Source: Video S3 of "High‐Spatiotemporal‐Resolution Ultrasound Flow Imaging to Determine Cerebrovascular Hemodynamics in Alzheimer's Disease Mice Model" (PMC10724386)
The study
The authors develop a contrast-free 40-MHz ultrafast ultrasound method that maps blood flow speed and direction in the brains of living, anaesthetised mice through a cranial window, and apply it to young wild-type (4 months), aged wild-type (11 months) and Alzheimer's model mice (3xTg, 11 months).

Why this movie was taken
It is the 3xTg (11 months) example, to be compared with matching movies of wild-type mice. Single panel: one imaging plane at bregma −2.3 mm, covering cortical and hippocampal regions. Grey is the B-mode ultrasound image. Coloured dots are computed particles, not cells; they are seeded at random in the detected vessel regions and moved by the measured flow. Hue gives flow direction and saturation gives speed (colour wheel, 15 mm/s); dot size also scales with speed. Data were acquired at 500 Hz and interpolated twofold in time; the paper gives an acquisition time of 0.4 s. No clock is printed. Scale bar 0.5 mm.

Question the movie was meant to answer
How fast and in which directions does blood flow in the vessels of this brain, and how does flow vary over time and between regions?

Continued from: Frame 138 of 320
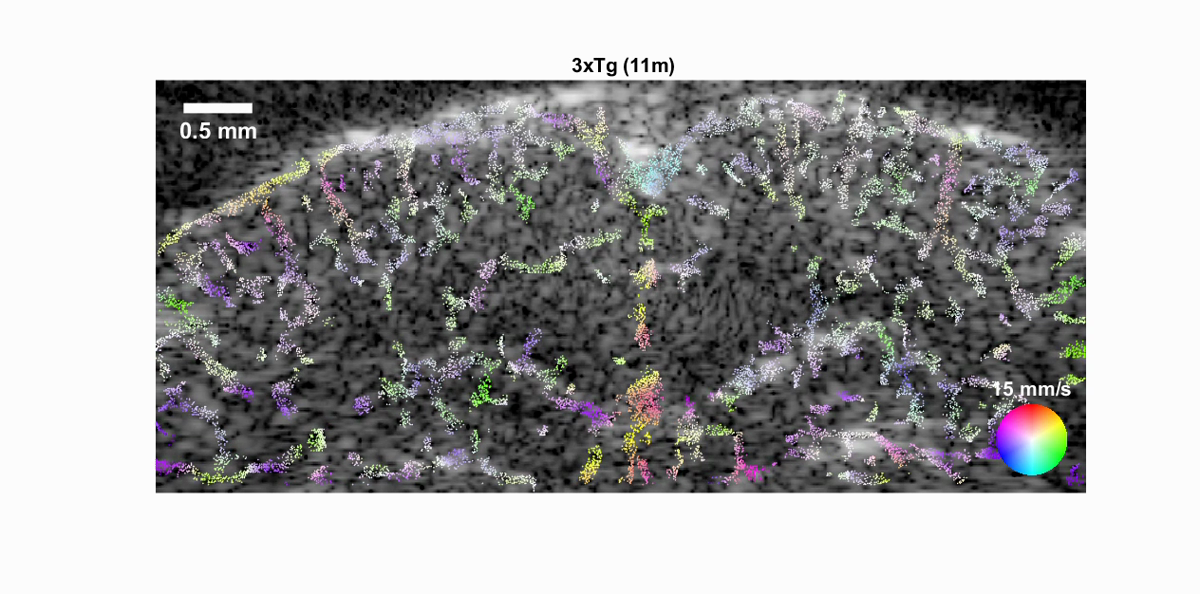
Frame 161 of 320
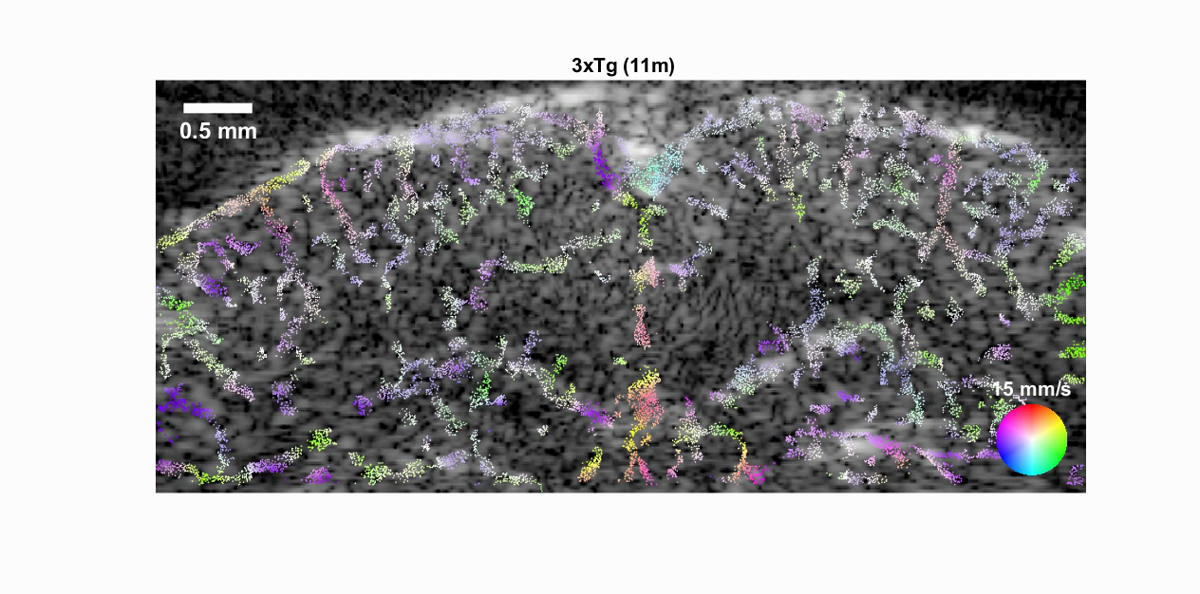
Blood accelerates away from the midline in the outermost deep vessel beside the hippocampal cluster, but little else supports a second systolic surge. Its saturation rises mainly in the first half of this roughly 29 ms interval and then holds, about 150 ms after a similar rise near frames 16 to 27, a plausible heartbeat interval. Yet ascending and descending flow elsewhere stay within a few percent of their low level.

Its neighbours disagree. The lateral basal vessel does not surge: its lower end is steady and its upper end runs more strongly toward the midline. The lowest vessel at the lateral edge loses its outward flow altogether. At the opposite lateral edge blood quickens outward modestly, and the cluster's short inner limb fades.

Beside the dorsal midline, the steep vessel gains fast sideways flow, mostly across its own axis, so this is doubtful as a pulse arriving along it. Meanwhile the dorsal cortex has moved some 4 µm inward, too slowly to create these swings by itself.

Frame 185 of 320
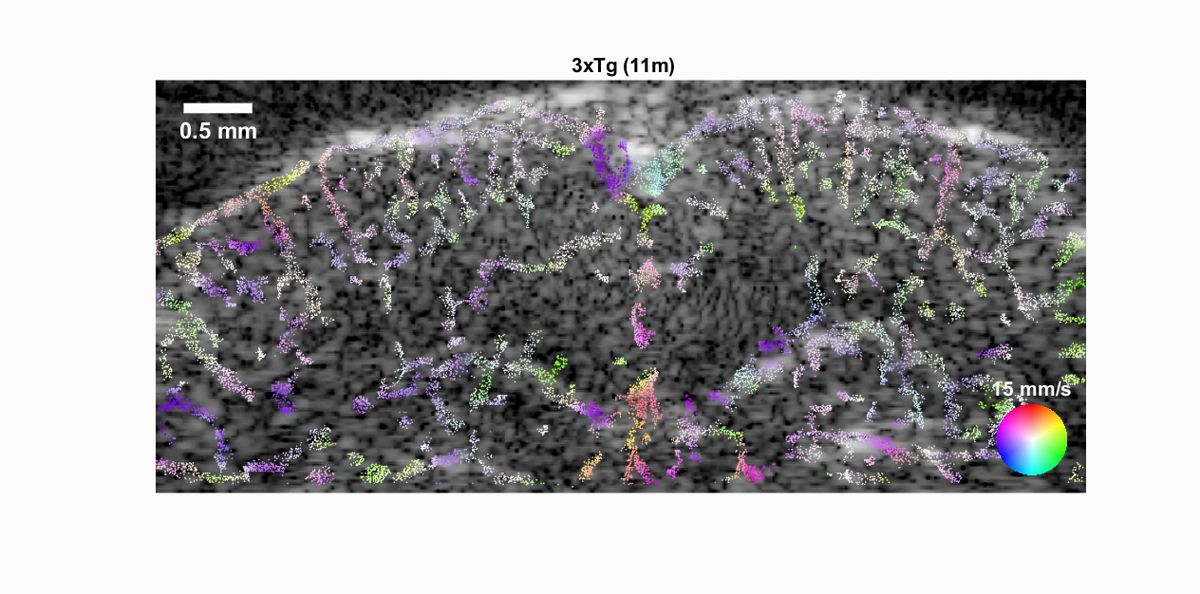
Ascending blood begins to quicken again while descending blood slows: over this roughly 30 ms upward flow in the cortex rises by about a fifth and downward flow there falls by about a quarter. A pulse should speed both, so this looks like a shared upward component. Two physiological guesses are easier venous outflow and weaker arterial inflow as pressure changes with breathing; an axial velocity bias is possible too. The dorsal cortex is still moving inward, so tissue motion has the wrong sign to add it.

In the lateral territory, blood in the outermost deep vessel still runs quickly outward, and the lower end of the basal vessel changes little. The ascending midline vessels gain a component toward that side, most strongly in their middle segment, and a deep cortical branch and the transverse vessel below it shift the same way. The opposite lateral edge slows.

Beside the dorsal midline, sideways flow stays strong and particles fill a neighbouring limb, which does not show that the vessel dilated.

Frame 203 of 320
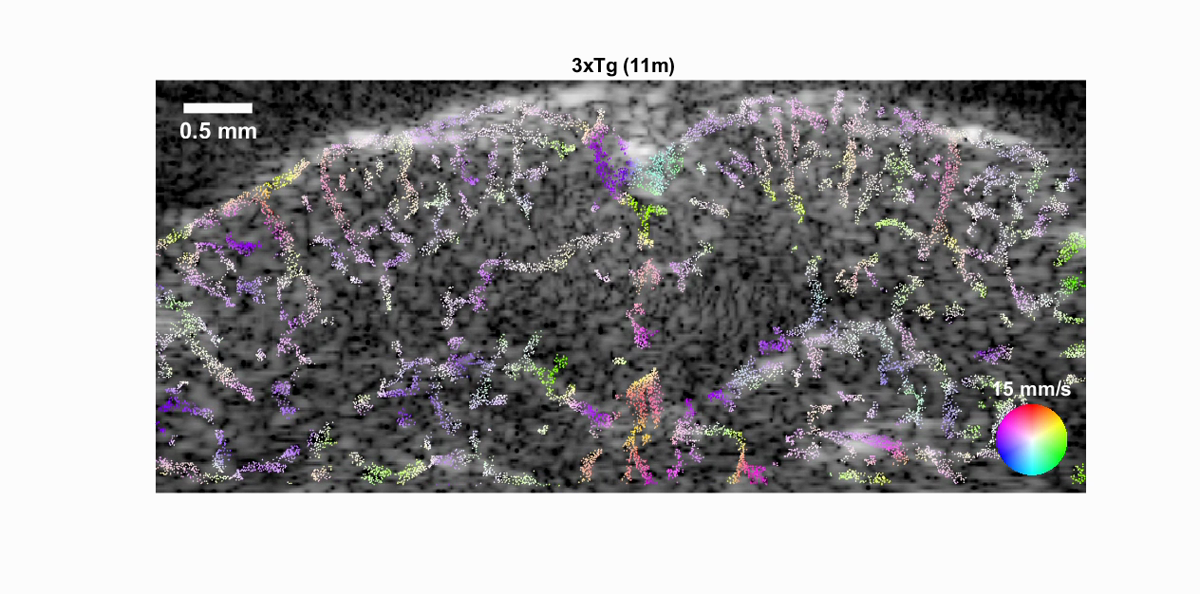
The shared upward component grows: over roughly 22 ms ascending blood in the cortex and midline quickens by about a tenth while descending blood slows by a similar fraction. The dorsal cortex continues its inward shift, now about 7 µm in all. The two follow a similar slow course, which suggests that breathing affects both, although no breathing signal is shown.

In the lateral territory, the outermost deep vessel, the short vessel above the basal branch and the basal branch's lower end all slow modestly while still carrying blood outward. These branches decay unevenly, but their earlier rise did not spread to flow along the vertical vessels, so a systolic ebb is not established.

The hippocampal cluster does the opposite: its upper and lower limbs regain lateral flow, and the short inner limb loses its medial component and turns weakly lateral. Neighbouring deep vessels therefore change in opposite senses at once, which fits regional error in the sideways estimate better than one arriving wave.

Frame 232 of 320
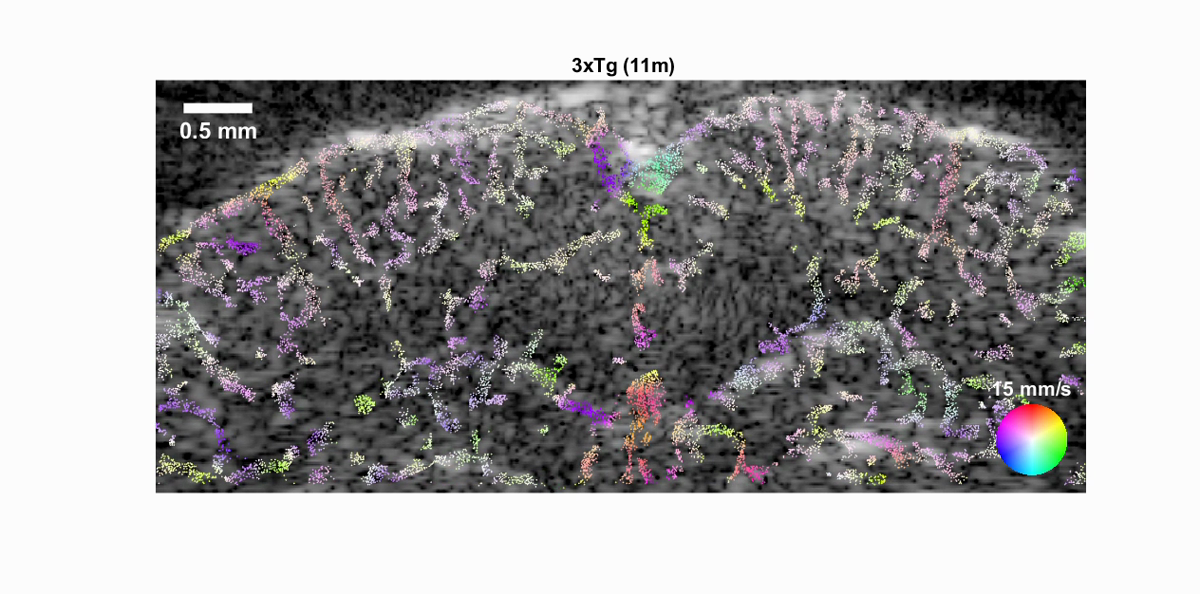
The shared upward component approaches its peak over this roughly 36 ms. Ascending blood gains another tenth, and descending blood falls to less than half its earlier crest; in the arched vessel's descending limb the downward flow almost stops. The dorsal cortex reaches its deepest point, about 9 µm inward, near frames 220 to 236. One slow breath could raise venous outflow and hold back inflow together, but an estimation bias would look similar.

In the lateral basal branch, outward flow fades over the first 20 ms or so and then turns medial at both ends. Small brain arteries normally keep forward flow, so this goes beyond diastolic slowing. Other vessels gain the same component: the hippocampal cluster loses lateral flow and a small segment at its outer edge turns medial and quickens. The outermost deep vessel still runs outward, though less strongly, so the shift is not uniform.

These changes amount to several millimetres per second, far beyond the tissue's own speed of around 0.1 to 0.2 mm/s.

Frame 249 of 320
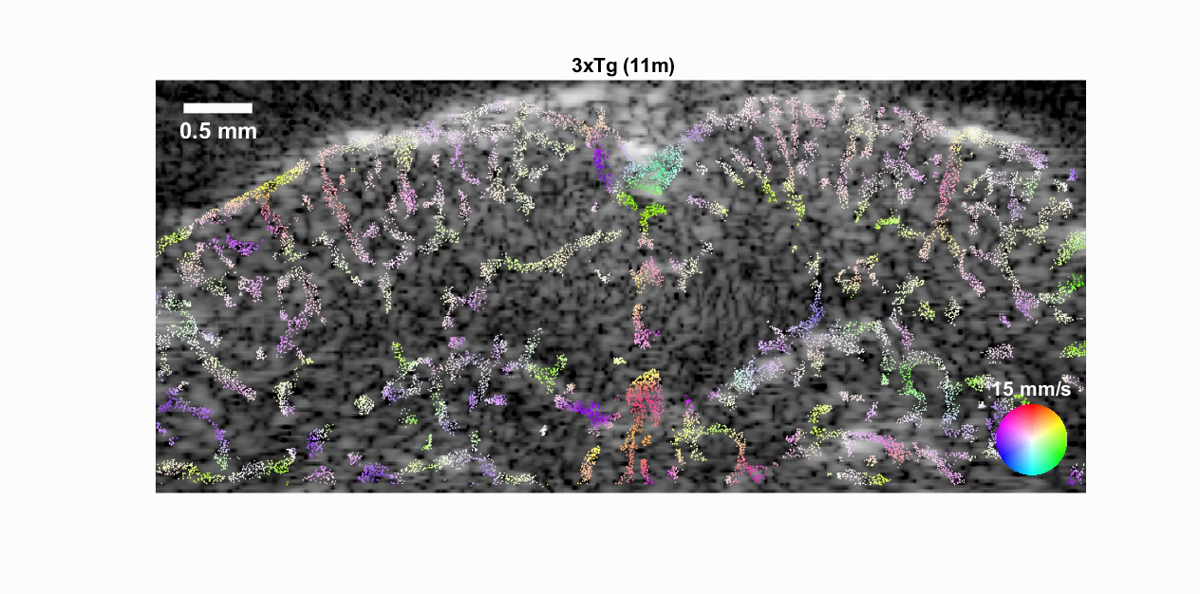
The dorsal cortex now recoils outward by roughly 4 µm over this 21 ms, its fastest movement in the recording so far, and descending blood begins to recover while ascending blood holds its speed. The shared upward component is therefore easing as the tissue relaxes, the order expected if one breath drove both. Even this recoil reaches only about 0.2 mm/s, so it cannot directly add the larger sideways changes.

Sideways, the middle segment of the ascending midline vessel loses part of its component toward the lateral base and runs more directly upward. The hippocampal cluster's lower limb loses its lateral flow, and the lower end of the lateral basal branch keeps and slightly strengthens its medial sign. In the arch's descending limb the same drift adds to outward flow, so its modest gain cannot be called a systolic surge.

The short vessel above the lateral basal branch loses the last of its outward flow. The deep midline trunk stays fast, and most small cortical branches remain slow.

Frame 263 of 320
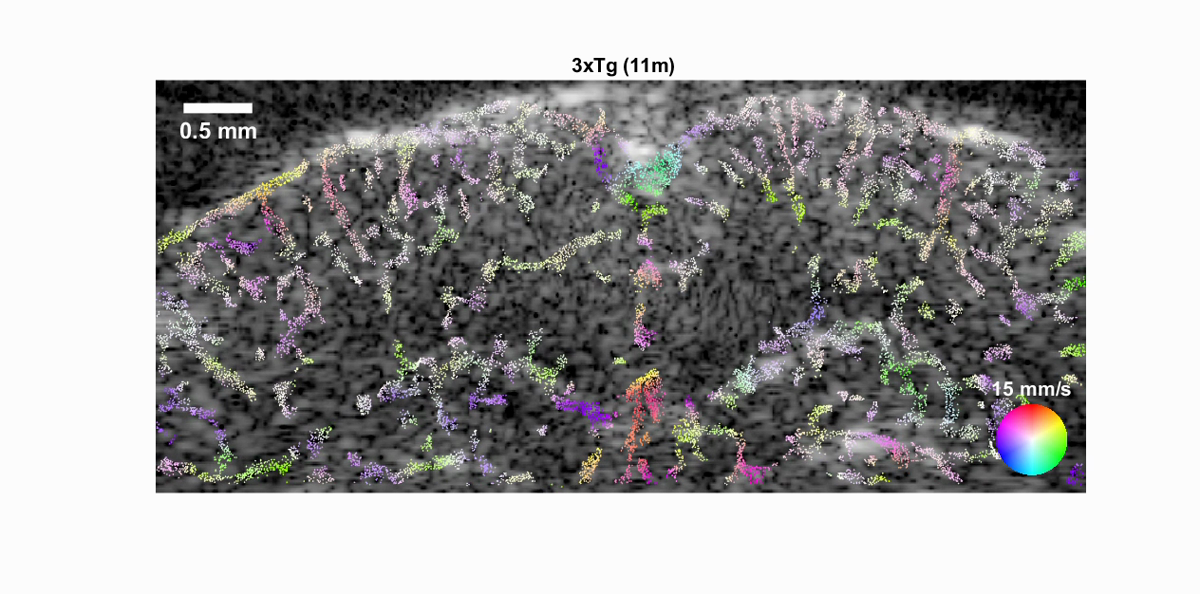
Descending blood continues to recover, by about a fifth over this roughly 18 ms, while ascending flow holds. Near the dorsal midline and in the arched vessel's descending limb, downward flow strengthens as the dorsal cortex settles back toward its starting position. Both directions are now fairly fast, which a shared upward offset no longer explains, so flow along the vessels may be entering a second high phase.

The lateral base does not take part. The lower end of its basal branch instead strengthens in medial flow, and the outermost deep vessel's outward flow weakens. The arched vessel's descending limb gains lateral flow in that same image direction, so part of its sideways gain may be estimation error, although the added downward flow follows its axis.

The sideways shift is again not uniform: a small lower limb of the hippocampal cluster gains lateral flow while its upper limbs lose it. Most small cortical branches remain slow.

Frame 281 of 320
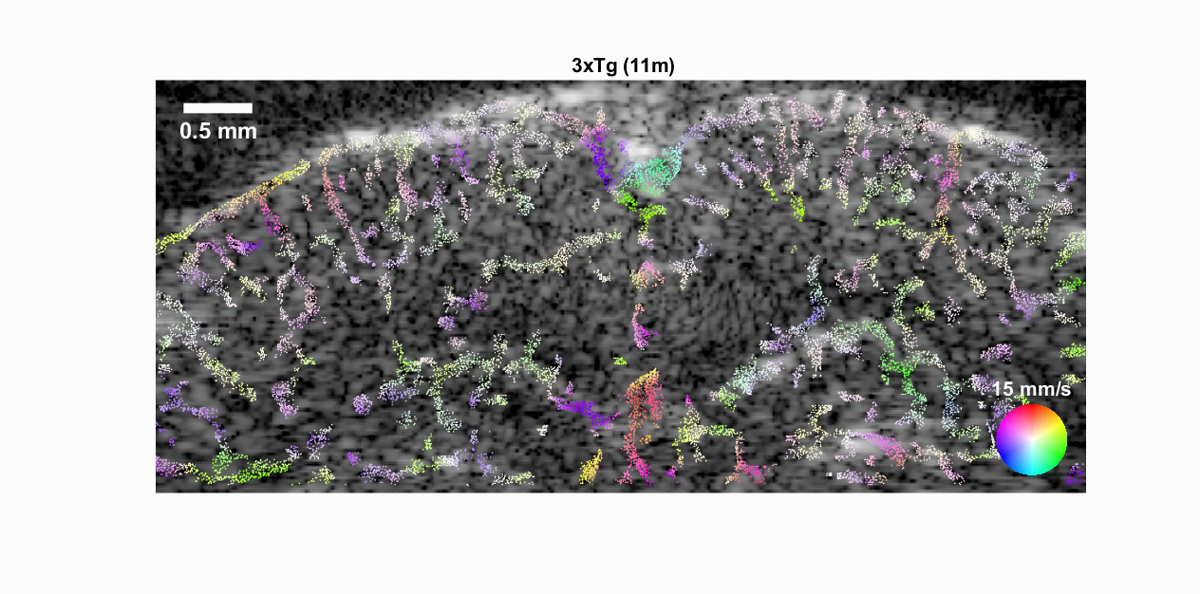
Blood now quickens along its own axis in both directions: over roughly 22 ms ascending cortical flow gains about a tenth and descending flow about a quarter, with the dorsal cortex almost back where it began. This resembles the early rise near frames 16 to 42 and is the best sign of a second pulse, about 0.3 s after the first began to rise. That is slow for a mouse heartbeat and closer to a breathing interval.

The steep vessel beside the dorsal midline also quickens, as it did near frame 161, about 150 ms earlier. Its velocity lies mostly across its axis, so this repeat is poor evidence for a heartbeat. The lateral basal branch keeps medial flow and shows no outward surge.

The hippocampal cluster returns to medial, slightly downward flow in its upper and lower limbs. In the arched vessel's descending limb, downward flow doubles and lateral flow strengthens, in keeping with the general rise. A small deep cortical branch gains the opposite sideways component.

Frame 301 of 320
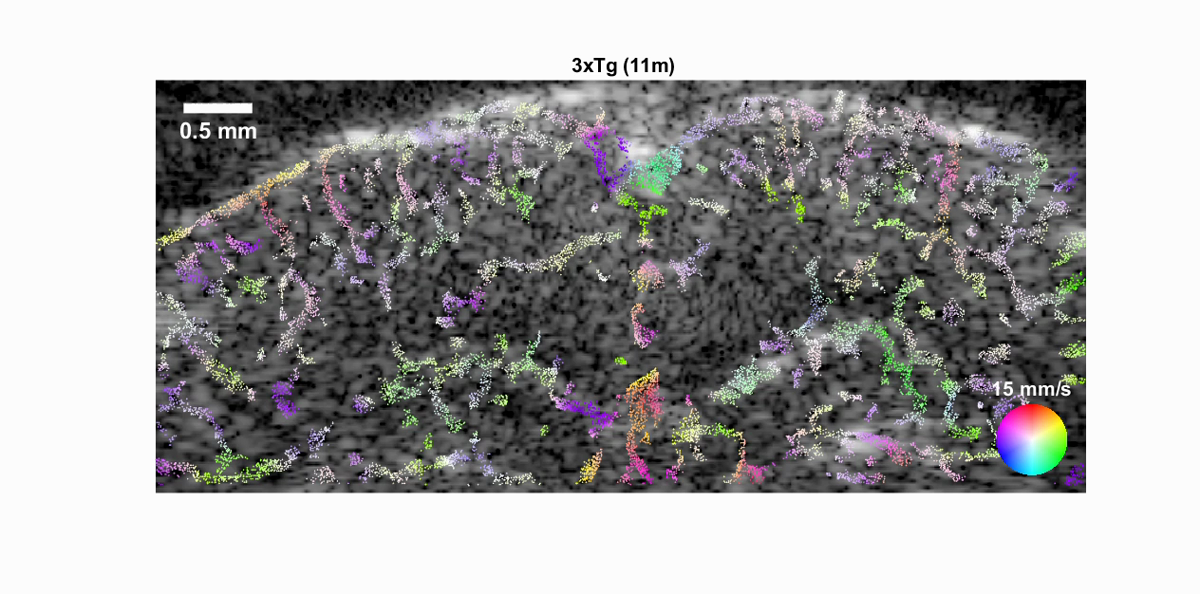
Descending blood keeps accelerating, by about another quarter over 25 ms, while ascending flow holds at its highest level. In the arched vessel's descending limb, blood runs faster both downward and laterally along the bend. Flow along the vessels' axes is thus in a second high phase, even though no outward surge appears in the lateral basal branch.

The hippocampal cluster settles into its medial phase, its outer limb passing from weakly lateral to clearly medial flow. This returns about 240 ms after the previous medial peak, equal to some 250 cycles per minute. Mice breathing under light isoflurane can reach about 260 breaths per minute (PMC8493718), so breathing cannot be excluded on rate, but the anaesthetic is not known here and one return is not a rhythm.

The short vessel above the lateral base gains fast lateral flow, mostly in the second half. As before, this velocity points across the steep vessel, so a local pulse is doubtful. The steep vessel beside the dorsal midline stays fast.

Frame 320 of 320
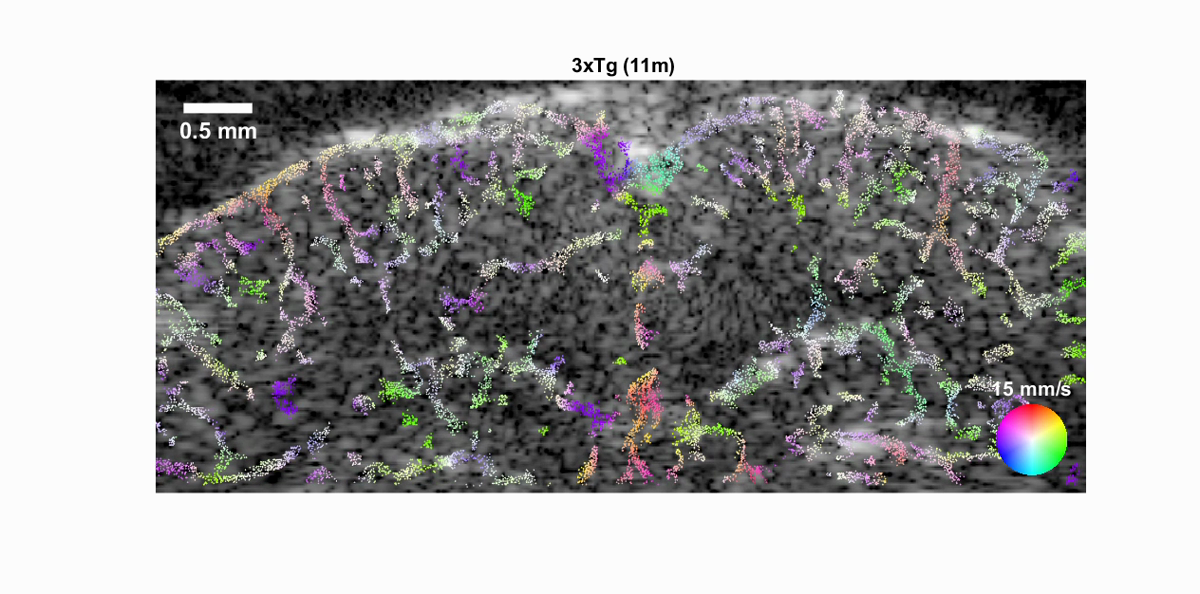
The recording ends with blood running fast along its vessels in both directions: over roughly 24 ms ascending and descending flow stay at or slightly above the early crest. The cycle is therefore about 0.3 s or longer and only one has been seen, too slow and too few to call a heartbeat. Breathing, vessel tone or processing remain possible.

Sideways flow relaxes in several deep vessels. The lateral basal branch loses its medial component and becomes slow at its lower end, the hippocampal cluster's upper limbs weaken, and the opposite arch's descending limb loses lateral but not downward flow. The cluster's outer limb and a small cortical branch above the lateral base strengthen in medial flow. Across the whole recording such sideways swings show no repeat at a heartbeat interval, so the earlier basal rises do not establish one.

The lasting regional contrast is firmer: the deep midline trunk carries blood upward at about 6 to 7 mm/s, while most small cortical vessels are slow. Attributing that to Alzheimer's pathology needs more than this animal.

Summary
The heart drives blood through pial, penetrating and deep cerebral vessels, and moving red cells report that flow by scattering ultrasound. The 320 frames span about 0.4 s, so each is 1.25 ms.

Throughout, the deep midline vessel carries blood toward the surface at about 6 mm/s or a little more, slowing by about a fifth in mid-recording and recovering, while most small cortical branches stay slow. Flow along the vertical vessels rises from about frame 16, crests near frames 55 to 60, sinks to a low between frames 110 and 180, and is high again by frames 281 to 320. Between the low and the second rise, ascending flow quickens while descending flow falls, as the dorsal cortex moves about 9 µm inward and back, probably with a breath.

Deep lateral vessels show larger sideways swings. The lateral basal vessel changes from medial to outward flow near frame 27, holds it past frame 83 and later turns medial. These swings do not follow the vertical rise and fall.

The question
The movie answers this partly. Regional contrast is clearest, and direction is credible where flow follows a vessel's axis: the midline trunk, the larger ascending cortical vessels, the lateral pial vessel and the arched vessel. It is doubtful for sideways flow. Typical variation over time is several times larger sideways than vertically, and in some steep vessels the velocity points across the wall. Flow through the plane is not shown.

Variation over time is real along the vertical axes, where opposite directions speed up together by about half between frames 16 and 60. It completes only one slow cycle of roughly 0.3 s, so it cannot be assigned to heartbeat. The sideways surges do not repeat at any heartbeat interval.

In the matching wild-type movies, 4 and 11 months old, displayed speeds are higher: averaged over vessel regions about 4 and 2.6 mm/s in the upper tissue against 1.8 mm/s here, and about twice as high in deep tissue. Their sideways swings are about three times larger, which inflates those speeds. With one example animal per group and no ECG, disease effects cannot be assigned.

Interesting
Ascending and descending flow move together at first and then apart. I am fairly confident of this pattern, less of its cause. Breathing could raise venous outflow and hold back inflow, or bias the axial estimate. Recording breathing and ECG, and repeating with ventilation briefly paused, would separate these.

Hippocampal and lateral basal branches reverse their sideways flow, with medial peaks in the cluster about 240 ms apart. True backflow is unlikely. Tissue motion, at most about 0.3 mm/s, is far too slow to add several millimetres per second, so error in the sideways estimate is likelier; wild-type mice show it too. Repeating the plane with the probe rotated, or with contrast-based tracking, would test this.

The deep midline vessel ascends steadily with a modest pulse. It could be a draining vein or an artery. Tracing its connections in adjacent planes or volumetric angiography, then labelling arterial smooth muscle in cleared tissue, would identify it.

